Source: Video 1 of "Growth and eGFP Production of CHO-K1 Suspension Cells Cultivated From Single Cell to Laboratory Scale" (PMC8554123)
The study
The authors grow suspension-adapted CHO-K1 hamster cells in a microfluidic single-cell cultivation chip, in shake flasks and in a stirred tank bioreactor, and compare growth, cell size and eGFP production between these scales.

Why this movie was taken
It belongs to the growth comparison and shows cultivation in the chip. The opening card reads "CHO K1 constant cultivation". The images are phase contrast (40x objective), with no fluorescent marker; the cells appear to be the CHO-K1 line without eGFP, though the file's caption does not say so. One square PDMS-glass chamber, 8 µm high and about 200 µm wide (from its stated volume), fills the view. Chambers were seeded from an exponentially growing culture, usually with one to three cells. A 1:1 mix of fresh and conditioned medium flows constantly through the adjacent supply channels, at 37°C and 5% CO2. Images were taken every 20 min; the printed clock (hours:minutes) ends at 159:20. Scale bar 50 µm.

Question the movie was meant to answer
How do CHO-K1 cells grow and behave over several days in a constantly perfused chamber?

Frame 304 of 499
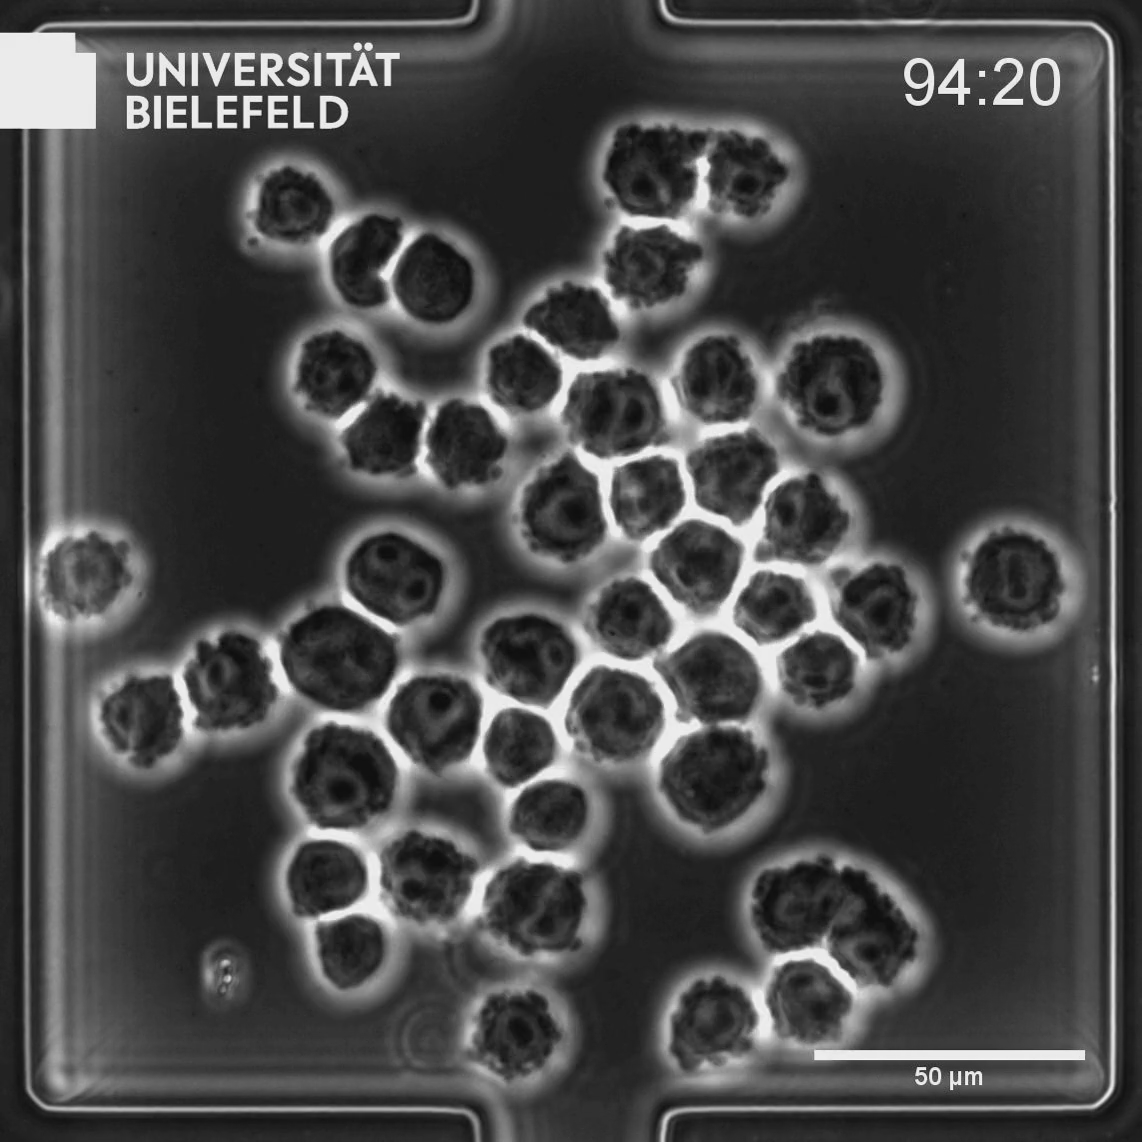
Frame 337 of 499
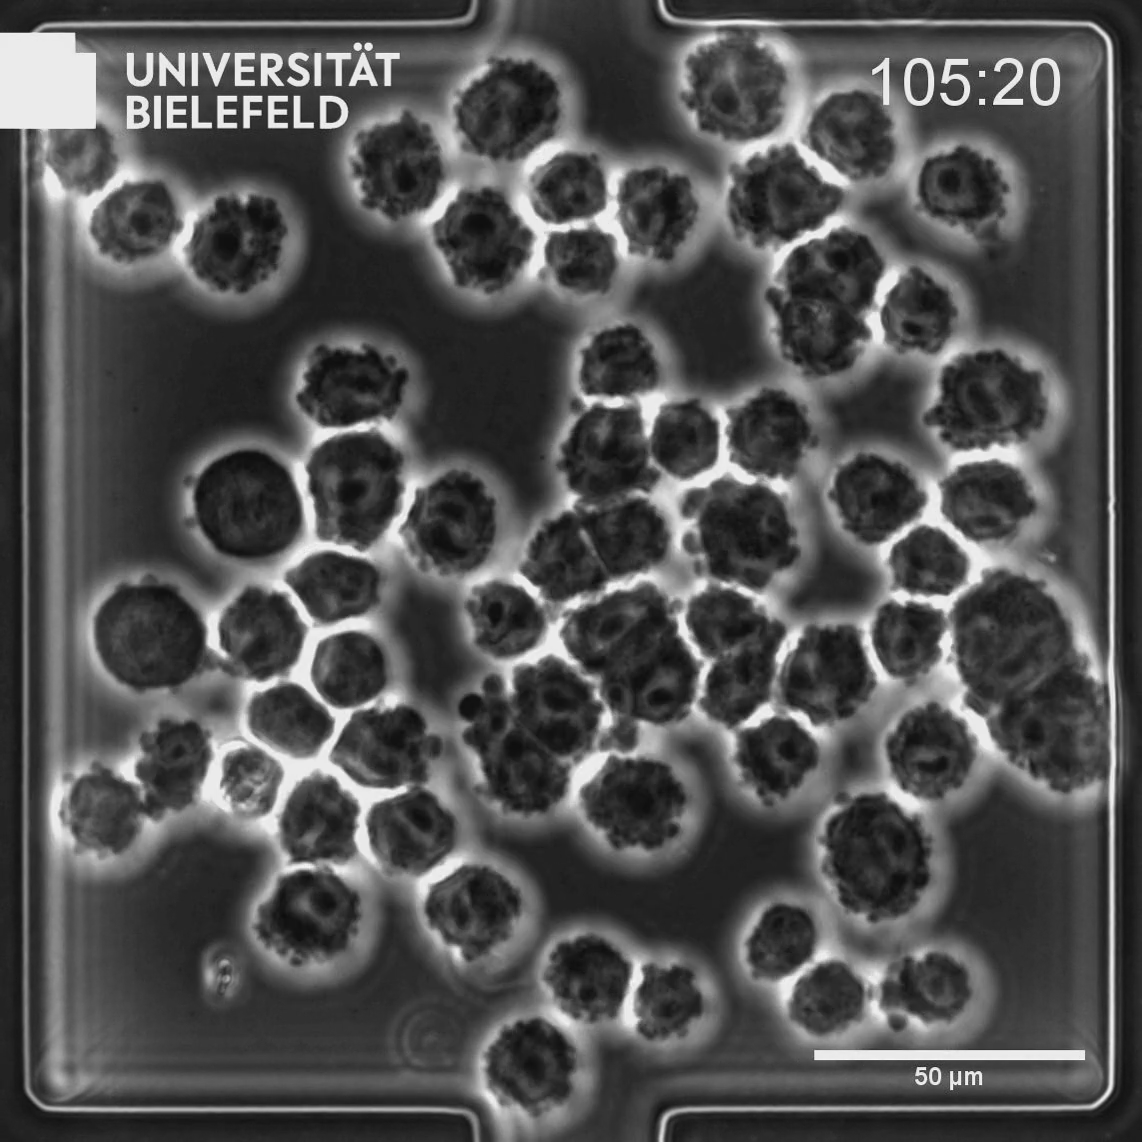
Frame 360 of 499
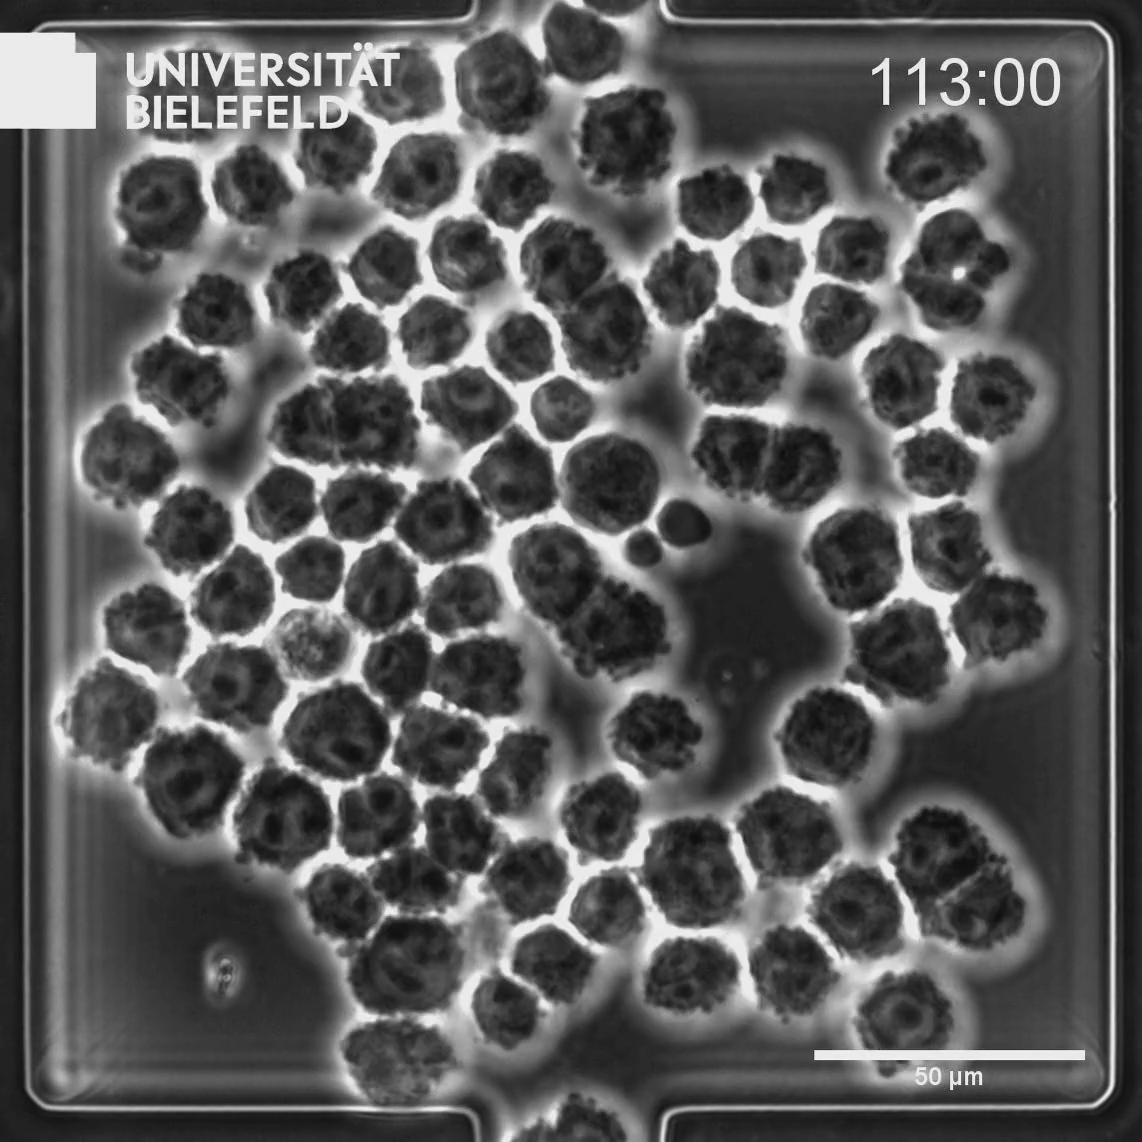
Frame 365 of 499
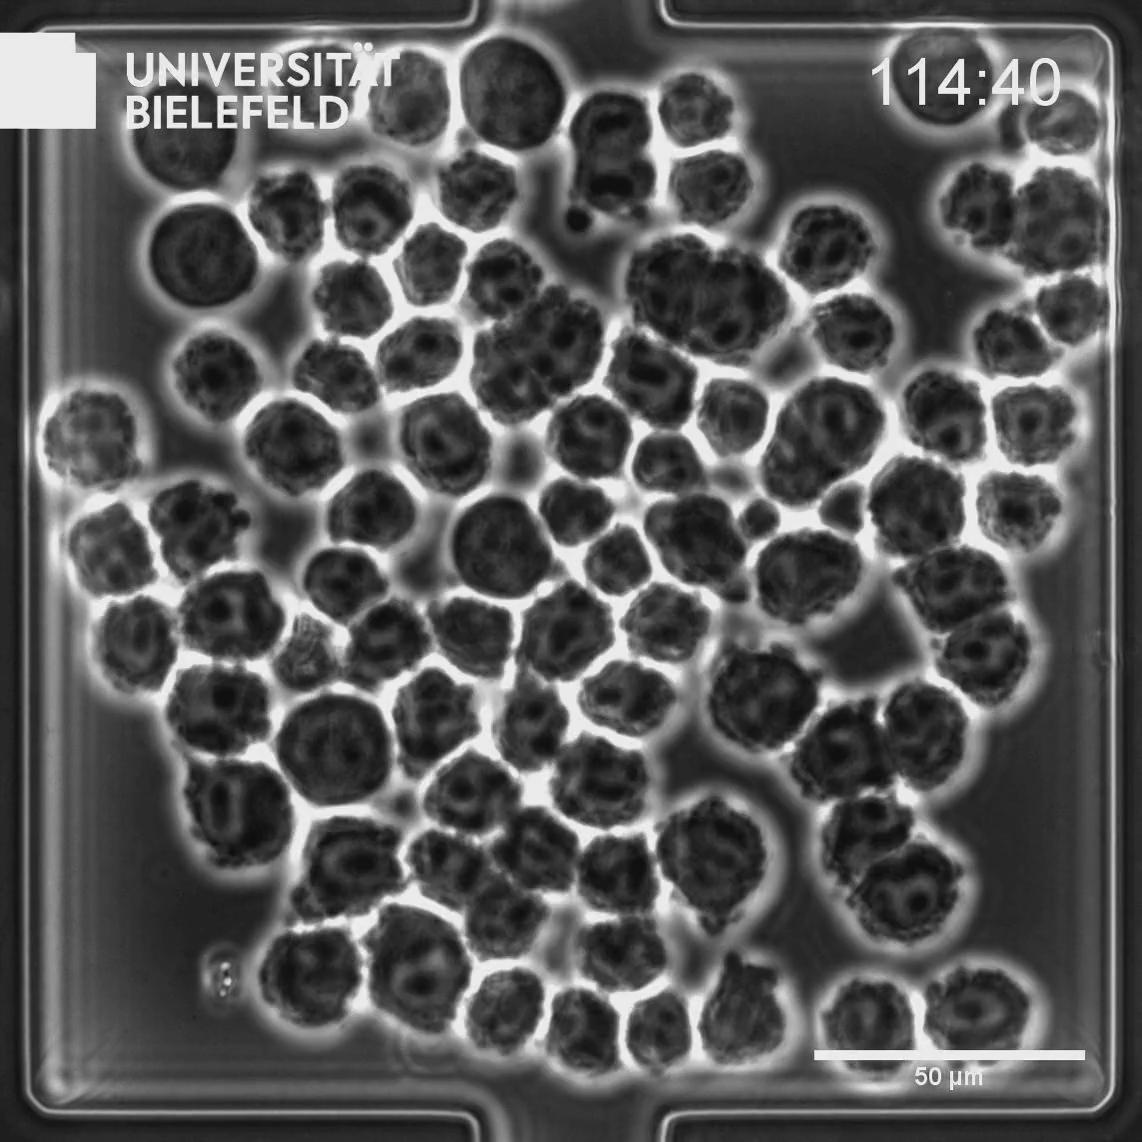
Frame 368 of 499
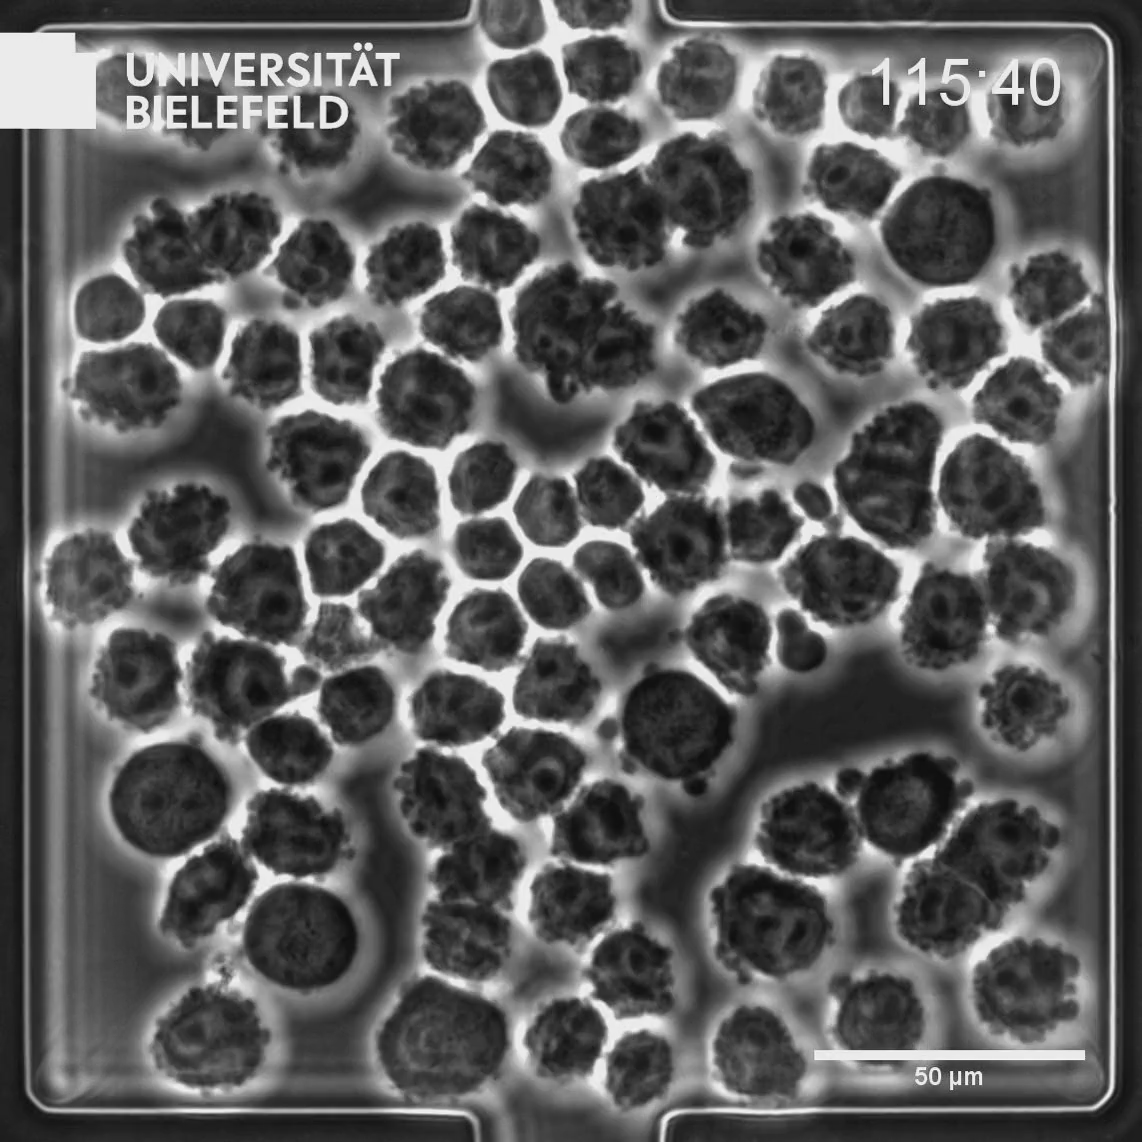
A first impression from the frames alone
Giant-cell mitoses recur about one cell cycle apart, as if one polyploid lineage were propagating. Giant rounding events cluster near 78:40 (a smooth round cell I estimate at about 24 µm, which the notes did not single out), 93-94 h, 110-112 h, 126-127.5 h and 138.5-140.5 h. The spacings are about 15, 17, 15.5 and 14 h, close to the 15-18 h cycle of normal cells here. The giant that split near 94:00 left a bulky double body at lower right at 94:20. A large body is then at lower right at 97:40 and near the right wall at 102:20, and the adhering giant pair at the side wall divides at 110:20-111:40. One, then two, then at least three giants would fit a heritable enlarged state rather than repeated independent accidents. The lineage link is inference: I did not track it in every frame, and the windows examined closely were not evenly spaced.

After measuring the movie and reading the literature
One giant hamster cell formed by apparent merging
Oversized cells do round up and divide in bursts about 14 to 17 hours apart, but the only giant traced to its start was not born giant: an ordinary-sized daughter of an earlier large cell appeared to merge with an unrelated neighbour, and the merged cell then divided in two.

No membrane or DNA label exists here, and a full lineage tree could not be made after about 112 h, so fusion and ploidy are inferred.

The first reader saw outsized round cells in bursts about one cell cycle apart and suspected a single polyploid family. The main bursts are real. A ring detector run on every frame finds typical rounded cells near 18-19 µm and at least ten giants of 23-27 µm near 77-79, 93, 110-111, 126-127 and 139-143 h. The pattern is not perfectly clean: a looser filter gives a few hits between bursts, and two hits fall on large interphase bodies. The period was chosen after seeing the data.

Tracking changes the story for one giant. The 78:40 giant, which shows no merging, divides into two separate daughters of ordinary size. At 81:40 the smaller one joins a neighbour that is not its sister. A boundary and two nuclei remain visible until about 88:40; then the boundary is gone. The body rounds once at 93:00, shows two parallel chromosome plates at 93:40, and splits in two. This is most simply fusion followed by one bipolar division. It is 1 of at least 10 giants.

The reader's next link fails: the bulky pair at 94:20 stood beside the giant while it was still in anaphase. Kinship nevertheless continues. One daughter of the 93 h giant, probably with its sister, enters a multinucleate body that resolves into the two giants of 110-111 h. That step could be sisters re-joining. Of four links between bursts, two have kinship support and two could not be made. Multinucleate bodies precede the 126:00 and 138:40 giants, but their origin is unknown.

One result warns against reading every joined outline as fusion. A neighbouring pair looked merged around 95 h, then separated and rounded as two cells at 101:40: of two joined pairs followed to division, one fused and one did not. The only other movie shows no giant, but it stops at 79:40.

The paper plots a sparse large-diameter tail at day 5 in the chip (Figure 3C); passages I read do not discuss it. Spontaneous fusion followed by division is known in human cancer lines, and failed cytokinesis in spheroids is an alternative. What is left is one apparent case in untreated CHO cells in a shallow chamber. What causes merging, how often it happens, and whether a family is prone to it are untested.

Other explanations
1. One propagating polyploid lineage (first reader), strict form: about 20%. For: kinship joins 78 to 93 to 110 h (2 of 4 between-burst links). Against: the 78 h giant's daughters are ordinary in size and a non-sister is needed to make the next giant; the 94:20 link is false; 2 of 4 links (111 to 126 h, 127 to 139 h) could not be made. The lower 111 h giant's daughters stay separate to about 113-114 h. No ploidy was measured. 2. Cytokinesis failure or re-joining of sisters: against at 93 h; live for 110 h, where the probable sisters adhere; not excluded later. About 25% as the usual route. 3. Tight adhesion mistaken for fusion: about 15% for the 93 h cell, since one comparable pair reversed; higher for later bodies. 4. Single-cell overgrowth or mitotic delay: favoured for the 78 h giant (mother 21.4 µm at 61:40; round about 2 h), although its track crosses crowded frames near 62-67 h. 5. Detector artefact: rejected for the giants at 78, 93, 110-111, 126 and 138-139 h, which were also seen by eye.

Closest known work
Nearest opened: PMC6721694 (passages). Time-lapse of adherent human cancer cells; 0.2-0.4% of neighbouring pairs fuse spontaneously (4-7% after heat), and fused cells later divide bipolarly or multipolarly. Same: fusion, then division of the fused cell. Left as new: one apparent case in untreated suspension CHO-K1 cells in an 8 µm chamber, with a giant's daughter as one partner. PMC5438690 (passages): binucleate cells from failed cytokinesis in spheroids; same crowding and binucleation, different route. From search results only, not opened: PMC2636893 (ploidy reduction in fusion-derived hepatocytes), PMC9957731 (routes to polyploid giant cancer cells), PMC9995442 (mammalian suspension cells in chambers). My five searches found no report of CHO giants arising by merging in a chip; that is a limited search.

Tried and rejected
Halo-threshold segmentation failed where cells touch, so a ring detector and hand tracking were used. Raw hits in a check with texture 1.8-3.0 lie in empty background and were dropped. Tracing the 126 h giant: followed back through a multinucleate body at the right wall to about 120:20; earlier links, possibly to an adhering pair of ordinary-sized cells, were too ambiguous. The 125:40, 127 h and 141-142 h giants were not traced to parents. The sister's identity at 94:40 is uncertain. My earlier estimate that merging is the general route (60%) was lowered to 40% after counting.

